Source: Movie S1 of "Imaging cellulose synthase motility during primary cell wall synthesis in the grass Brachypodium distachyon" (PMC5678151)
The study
The authors made B. distachyon lines expressing a cellulose synthase catalytic subunit (CESA3 or CESA6) fused to mEGFP, in a wild-type background. They image the tagged complexes in living seedlings, in the mesocotyl and root and with selected inhibitors, and compare them with the Arabidopsis thaliana hypocotyl.

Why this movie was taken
It is the basic, untreated mesocotyl recording. The mesocotyl is the first stem internode; seedlings were grown in the dark for 3 to 4 days and mounted whole in water. The single greyscale channel is GFP-BdCESA3, which marks cellulose synthase complexes at or near the plasma membrane; Golgi bodies and vesicles can also carry the label. A TIRF microscope (60X objective) was used with sub-critical angle illumination, so only a thin layer near the coverslip is in focus. There are 150 frames, 0.5 s exposure, one every 1.6 s, about 4 min in total. No clock or scale bar is visible in the frames supplied.

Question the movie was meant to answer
How is the GFP-CESA3 signal distributed in mesocotyl cells, and how, if at all, does it change over time?

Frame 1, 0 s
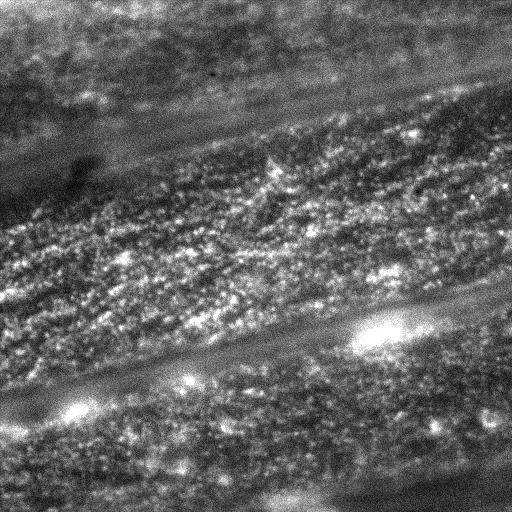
The mesocotyl cells of this dark-grown seedling carry cellulose synthase complexes in the plasma membrane, the machines that spin glucan chains into the wall's microfibrils. In other plants, complexes are assembled in the Golgi and delivered by vesicles. Polymerisation then pushes each one through the membrane, often along cortical microtubules, at about 350 nm per minute in Arabidopsis [PMC6161165]. The recording asks how GFP-CESA3 is arranged in an untreated grass cell, and whether it moves the same way. At such speeds a complex would travel little more than a micrometre in four minutes.

One elongated cell has its cortex in focus, and it is densely studded with GFP-CESA3 puncta, many strung into short, roughly parallel rows running along or slightly oblique to its long axis. Such rows suggest complexes sharing tracks, probably microtubules, which are unlabelled here. The cell below also carries puncta, less clearly aligned, while the one above lies mostly out of the thin focal layer, so its blur does not mean it lacks complexes. The largest bright bodies lie just across the lower wall, along the edge of the lower cell; these and a small ring in that cell are probably Golgi or other endomembrane compartments, the large masses perhaps clusters in thicker cytoplasm. A single frame cannot show which puncta are moving or active.

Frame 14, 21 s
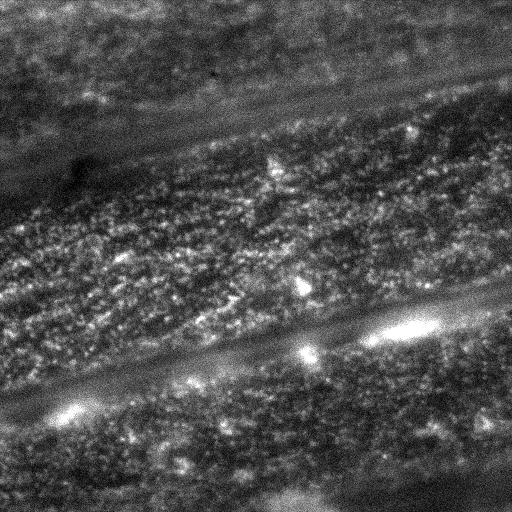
The GFP-CESA3 in these cells now separates into a slow population and a fast one. The rows of puncta at the cortex keep their layout over 21 s, including the oblique row near the lower edge of the focused cell. That fits complexes held in the membrane: at Arabidopsis speeds each would advance only about 0.1 µm, so this stability does not mean they are idle.

The larger bodies change within seconds. In the focused cell, one brightens and stretches along the cell by 6 s, looks like two or three lobes at 10 s, then fades from view. Another emerges around 10 s and lingers, while across the wall the big mass in the lower cell becomes longer and thinner. This supports mobile Golgi or other endomembrane carried in streaming cytoplasm, probably by actin and myosin. Bodies may simply enter and leave the thin focal layer, so none of this demonstrates delivery to the membrane. All three cells dim by the same fifth, in focus or not, which is bleaching rather than complex loss.

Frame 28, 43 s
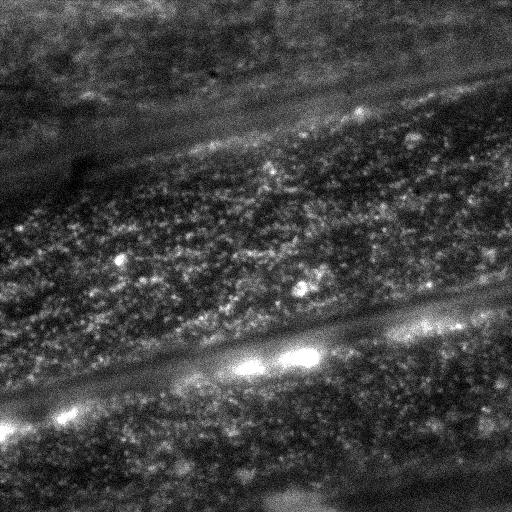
The endomembrane carrying GFP-CESA3 keeps rearranging, while the membrane complexes begin to slide along their rows. In the focused cell, the body just above the lower border stays in place but changes form: compact at 21 s, diffuse by 29 s, lobed around 32 to 35 s, then bright again with a fainter neighbour. A body farther from it goes from elongated to loosely ring-like to a compact spot. In Arabidopsis, Golgi appear as rings of this kind [PMC10656550], so these are probably Golgi stacks tilting, clustering or shifting in depth. On the upper border of the same cell, a small body enters at about 32 s and starts to run along the long axis.

In the lower cell, the elongated mass against the shared wall splits into lobes and fades while two bodies nearby brighten, one drawing toward the other. Cytoplasm is probably carrying clustered Golgi through the focal layer; synthesis or breakdown of CESA3 would be an unlikely explanation in seconds.

The main row alignment persists, but by 40 s the puncta have spread out along the rows from their starting places and hardly at all across them, as expected if each complex is being pushed along a shared track. Continued bleaching explains the further dimming, which again affects every cell.

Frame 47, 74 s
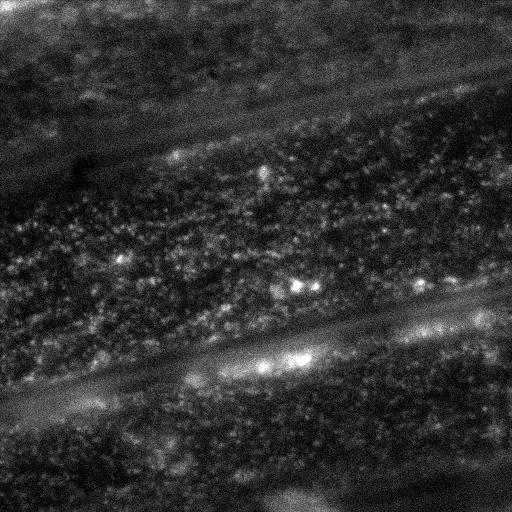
The membrane complexes are now measurably travelling, and in both directions along their rows. Compared with the start, the puncta pattern of the focused cell has divided by 70 s into two about equally strong sets, each shifted by roughly one punctum width, one set each way. Drift of the seedling would carry all puncta the same way, so this is the bidirectional movement of complexes on shared tracks, as in Arabidopsis. The oblique row stays traceable because complexes slide along it without leaving it.

The endomembrane moves about a hundred times faster, and in bursts. Along the focused cell's upper border, what appears to be one body advances intermittently along the long axis, slowing around 64 to 69 s and then moving on. In the lower cell, against the shared wall, another body enters travelling the opposite way by 53 s, pauses from 58 to 69 s, then disappears by 74 s. Such bursts and pauses resemble actin-myosin Golgi transport in other plants, and each cell sets its own direction.

Also in the lower cell, the two-lobed mass becomes a beaded string, supporting a cluster of several compartments. Inside the focused cell, the pausing body above the lower border resolves into two bright spots and a fainter one, probably neighbouring stacks separating or tilting, not necessarily a division.

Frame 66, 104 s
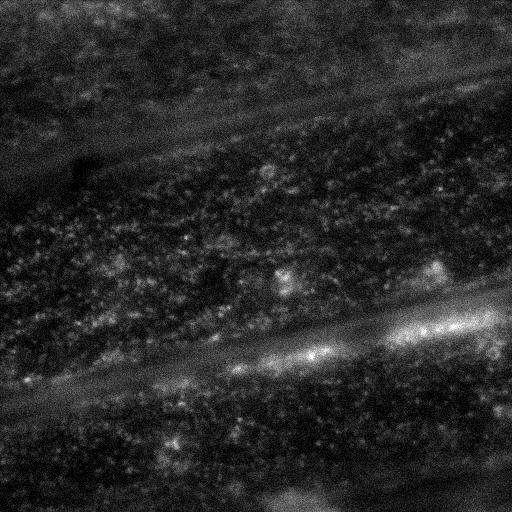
The membrane complexes keep sliding both ways along their rows while the endomembrane circulates past them. Since the start, the two sets of puncta in the focused cell have each moved a little more than one punctum width along the rows, and the spread across the rows has hardly changed. The oblique row and a straighter mid-cell row therefore persist despite dimming, as tracks on which individual complexes change place.

In the lower cell, against the shared wall, two masses extend into an almost continuous beaded string by 90 s, then part again by 104 s, the farther one shifting along the cell axis. This reversible joining is probably streaming cytoplasm carrying clustered Golgi through the focal layer, rather than membrane fusion and fission.

Inside the focused cell, the paired spots above the lower border draw together by 83 s, then realign crosswise and become loosely ring-like while staying nearly in place. Nearer the upper border, a compact body that has not moved since the start opens into a small ring. Both strengthen the Golgi reading, probably stacks turning relative to the focal plane. The body travelling along the upper border stretches out and fades, probably leaving focus.

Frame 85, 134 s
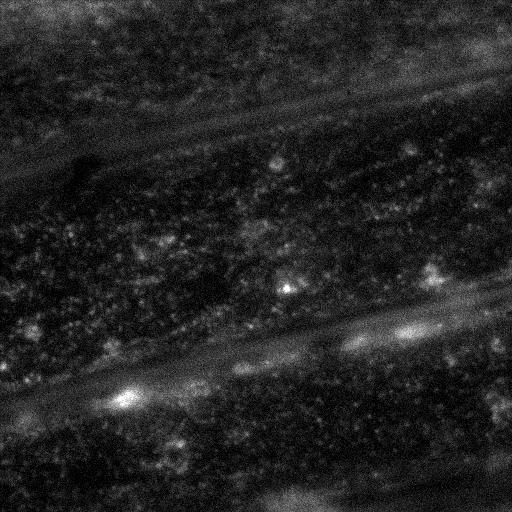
The endomembrane carrying GFP-CESA3 moves in bursts while its larger clusters rearrange almost in place. In the focused cell, what seems to be one small body shifts rapidly toward the lower border between 114 and 118 s, then nearly stops through 134 s, consistent with actin-based Golgi transport. The two clusters above that border open into several lobes, then become more compact by 134 s, probably as neighbouring stacks turn and regroup.

In the lower cell, the long masses against the shared wall shorten and fade, and a separate bright body comes into view at 133 s and races along the wall to 134 s. That is transport of an existing compartment, since new CESA3 synthesis could neither appear nor move so quickly. Deeper in this cell, a cluster resolves into a ring of puncta around a dark centre, either one Golgi seen face-on or several compartments grouped together.

The complexes in the focused cell continue to move apart along their rows; by 131 s the two sets have each shifted by about one and a half punctum widths from the start. The oblique row remains traceable, while the straighter mid-cell row is harder to follow as bleaching has left the cell at under a third of its initial brightness.

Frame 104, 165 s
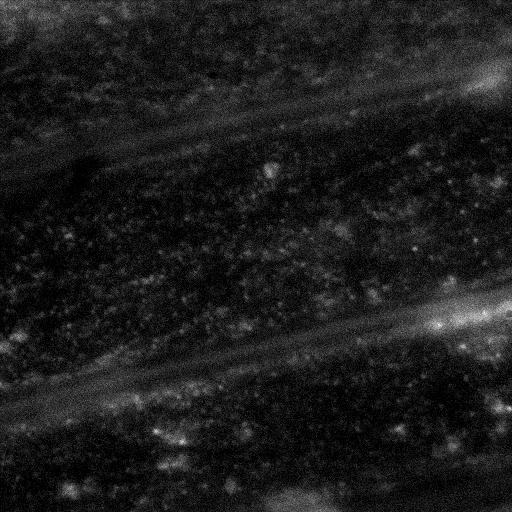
The Golgi clusters that had lingered in the focused cell now leave or break up, while the lower cell carries a whole train of bodies one way along the shared wall. In the focused cell, one cluster above the lower border turns diffuse by 139 s. Bright bodies then appear in mid-cell at 144 s, a changing group of small bodies lies farther along the cell to 160 s, and few remain by 165 s. The neighbouring cluster becomes a compact, partly ring-like body, then separates into lobes at 160 s and fades. Their parking was therefore temporary, probably ending as actin-myosin transport resumed, though loss from focus contributes.

In the lower cell, several bodies enter at one end of the wall from 139 s and travel in the same direction, so the masses clear from that end while a beaded string gathers at the other. A shared route with streaming cytoplasm is the likely cause. The ring deeper in this cell opens and becomes two separate groups, favouring several compartments over one face-on Golgi.

The oblique row remains traceable. A small punctum appears in the focused cell at about 147 s and keeps its place to 165 s, but a moving complex would advance only a quarter of a punctum width in that time, so it could be a membrane complex or a tethered vesicle; insertion cannot be inferred.

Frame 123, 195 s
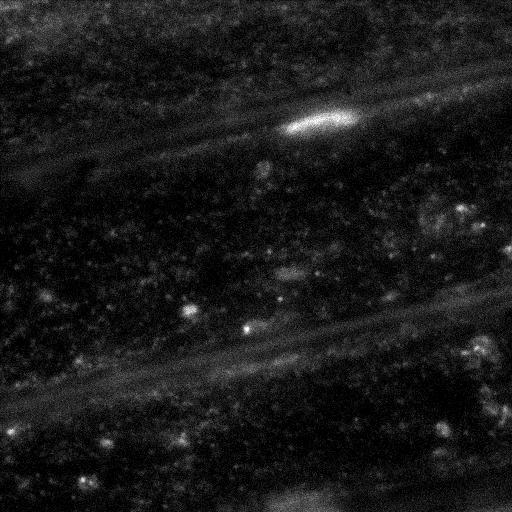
The endomembrane carrying GFP-CESA3 now makes long directed runs, in opposite directions in neighbouring cells. Along the focused cell's upper border, a large cluster, slow until about 174 s, splits into lobes and advances along the cell axis by 186 s, nearly halts at 190 s, then covers more distance in the last 5 s. It ends as one bright rod, through merging lobes or motion blur. A smaller body precedes it in the same direction, suggesting a shared actin-myosin or streaming route. Just inside that border, the small ring-like body, probably Golgi, barely moves, so transport differs over short distances. In the lower cell, the beaded string clears from the shared wall by 170 s, and from 184 to 190 s bright masses race along it the other way. New clusters gather in the focused cell, so the earlier departures were exchange, not depletion.

The punctum seen from about 147 s falls abruptly to a third of its brightness at about 178 s without leaving, and is lost by 195 s. A much brighter one appears suddenly near the lower border at 173 s and persists. Arabidopsis delivery vesicles pause similarly, but insertion remains unshown.

The oblique row is now hard to trace, yet the complexes have not stopped: between 100 and 192 s the puncta again separate into two sets moving opposite ways at the same pace as at the start. The row is therefore fading by bleaching, not because synthesis has ended.

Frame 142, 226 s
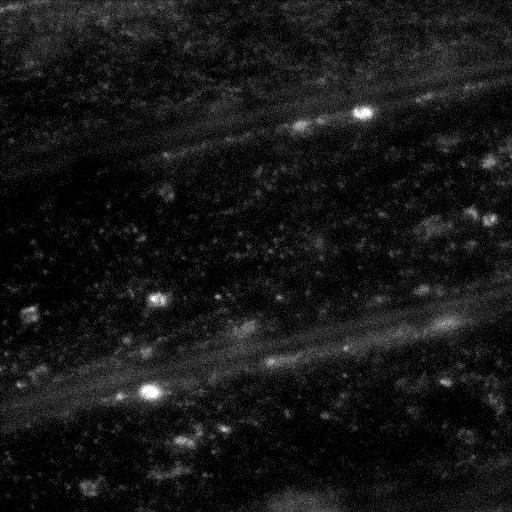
The endomembrane carrying GFP-CESA3 parks and travels at the same time in the same cell, so transport is controlled locally rather than set by a uniform flow. Along the focused cell's upper border, the bright rod sweeps on at 197 s, roughly a thousand times faster than a membrane complex, and is gone by 200 s. The small ring-like body just inside that border, parked since the start of the recording, then leaves: it begins to shift at about 213 s and has gone from its place by 219 s, as if a tether had been released. From 213 s one body runs along the border and slows, and a second stops behind it from about 222 s.

In the lower cell, against the shared wall, a bright body with a small companion stays almost in place from about 203 to 216 s, then creeps along the cell axis. Farther along, what seems to be one body advances the same way much faster from 211 s, alternating between compact and smeared. Golgi here are probably tethered in some places and pulled by actin-myosin in others.

Inside the focused cell, the body just above the lower border loses its bright tip and becomes loosely ring-like by 221 s without leaving, again like a turning Golgi stack. The bright punctum beside it remains, while another mid-cell punctum, last clear at 216 s, disappears. The complexes are faint but still move both ways along their former rows, though no insertion can be identified.

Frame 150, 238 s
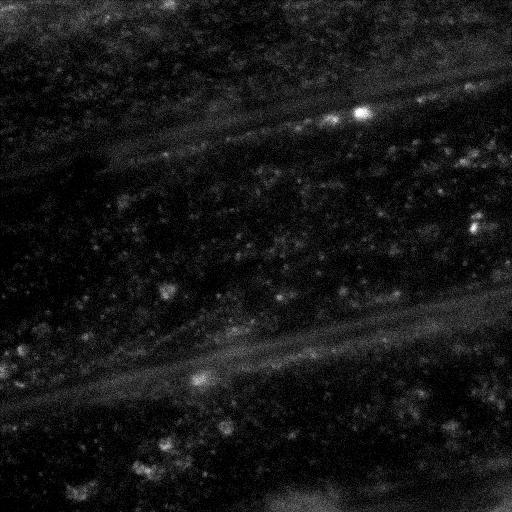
The GFP-CESA3 endomembrane again parks and travels side by side, and one body now reverses. On the focused cell's upper border, one bright body stays parked. The body that had run past it slows to a stop near 227 s, then turns back and closes in on it by 238 s. Streaming alone would not reverse one body beside another that stays still, so local tethering and motor transport, probably actin-myosin, are more likely. In the lower cell, the bright body that was creeping along the shared wall now advances along the cell axis in every frame, without a full stop, then dims by 238 s, probably as it leaves focus; its small companion is lost by 230 s. Inside the focused cell, the body above the lower border fades by 230 s and reappears almost in place, while a pair of spots farther along turns crosswise, probably reorienting Golgi.

The bright small punctum near that body still holds its position. A faint oblique line is visible again near the lower border, probably the earlier row. Between 131 and 230 s the complexes have again moved both ways along the rows by a little over one punctum width, so the membrane population is still active under rapidly moving compartments; insertion of new complexes is not resolved.

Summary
In these mesocotyl cells, GFP-CESA3 occupies two pools on different timescales. Many cortical puncta, presumably cellulose synthase complexes in the plasma membrane, form short rows along or slightly oblique to the cell axis (0 s). The rows hold their layout for the first minutes because the complexes slide along them: by about 70 s the puncta separate into two similar sets that have moved about one punctum width in opposite directions, with almost no spread across the rows. The pace, about three-quarters of a punctum width per minute, is the same early and late, and the lower and upper cells show it too. The rows fade as the focused cell falls to under a fifth of its brightness by 165 s, but movement continues to the end.

Larger bodies, some ring-like and probably Golgi, move from about a hundred to a thousand times faster, in bursts. Clusters in the lower cell form and part as beaded strings against the shared wall (43 to 104 s), then travel one way along it (139 to 165 s). In the focused cell, clusters linger, disperse by 165 s and are replaced; a large cluster runs along the upper border the opposite way (174 to 197 s). One ring-like body stays parked from the start until about 213 s, then leaves, and another body reverses at about 227 s. Such stop-and-go transport resembles the actin-myosin movement of Golgi in other plants.

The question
The movie answers the question. Distribution: dense cortical puncta in rows, with larger, probably endomembrane bodies along cell edges and inside the cells (0 s). Change: the complexes move slowly, steadily and in both directions along their rows, while the larger bodies move, regroup and leave focus (43, 134, 195 and 238 s). No scale is given, but if a punctum's image is about 0.25 to 0.3 µm wide, the speed is roughly 0.2 µm per minute, the same order as the 0.35 µm per minute of Arabidopsis [PMC6161165]. In the study's recording with the cellulose synthesis inhibitor DCB, puncta keep their places over the same times, so the movement probably reflects synthesis. In the recordings with oryzalin or latrunculin the two-way movement is still present. Insertion into the membrane is not shown.

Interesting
1. The cortical puncta fade while mobile bodies still appear bright at 195 and 238 s. Bleaching is the likely cause: all cells lose the same fifth by 21 s, late puncta are no wider than early ones, and they keep their pace. Mobile bodies may arrive unbleached from deeper cytoplasm, whereas membrane complexes stay in the illuminated layer and are replaced slowly. Confidence is fairly high for bleaching, moderate for slow replacement. FRAP, and varied illumination, would test it.

2. A small punctum appears suddenly at 173 s near a pausing body and stays to 238 s, several times brighter than its bleached neighbours. It shifts by less than one punctum width and then stops, without the steady travel of a complex. It could be a tethered vesicle or newly delivered, unbleached complex; Arabidopsis delivery vesicles stay static for 60 to 90 s before steady movement [PMC8745698]. Confidence is low, because the recording ends during the pause. Longer tracking after prebleaching the cortex, with an exocyst marker, would show whether steady movement follows.

3. The complexes travel near the long axis in all three cells, within about 15° of it, tilting one way in the focused cell and slightly the other way in its neighbours. Transverse microfibrils are often associated with elongation, but even fast-elongating dark-grown Arabidopsis hypocotyls show only limited transverse microtubules at the outer epidermal face, while the inner face stays more transverse [PMC6651120]. The same may hold here, or growth may have slowed; that meaning is a guess. Imaging CESA3 with a microtubule marker at outer and inner walls, alongside growth measurements, would test it.

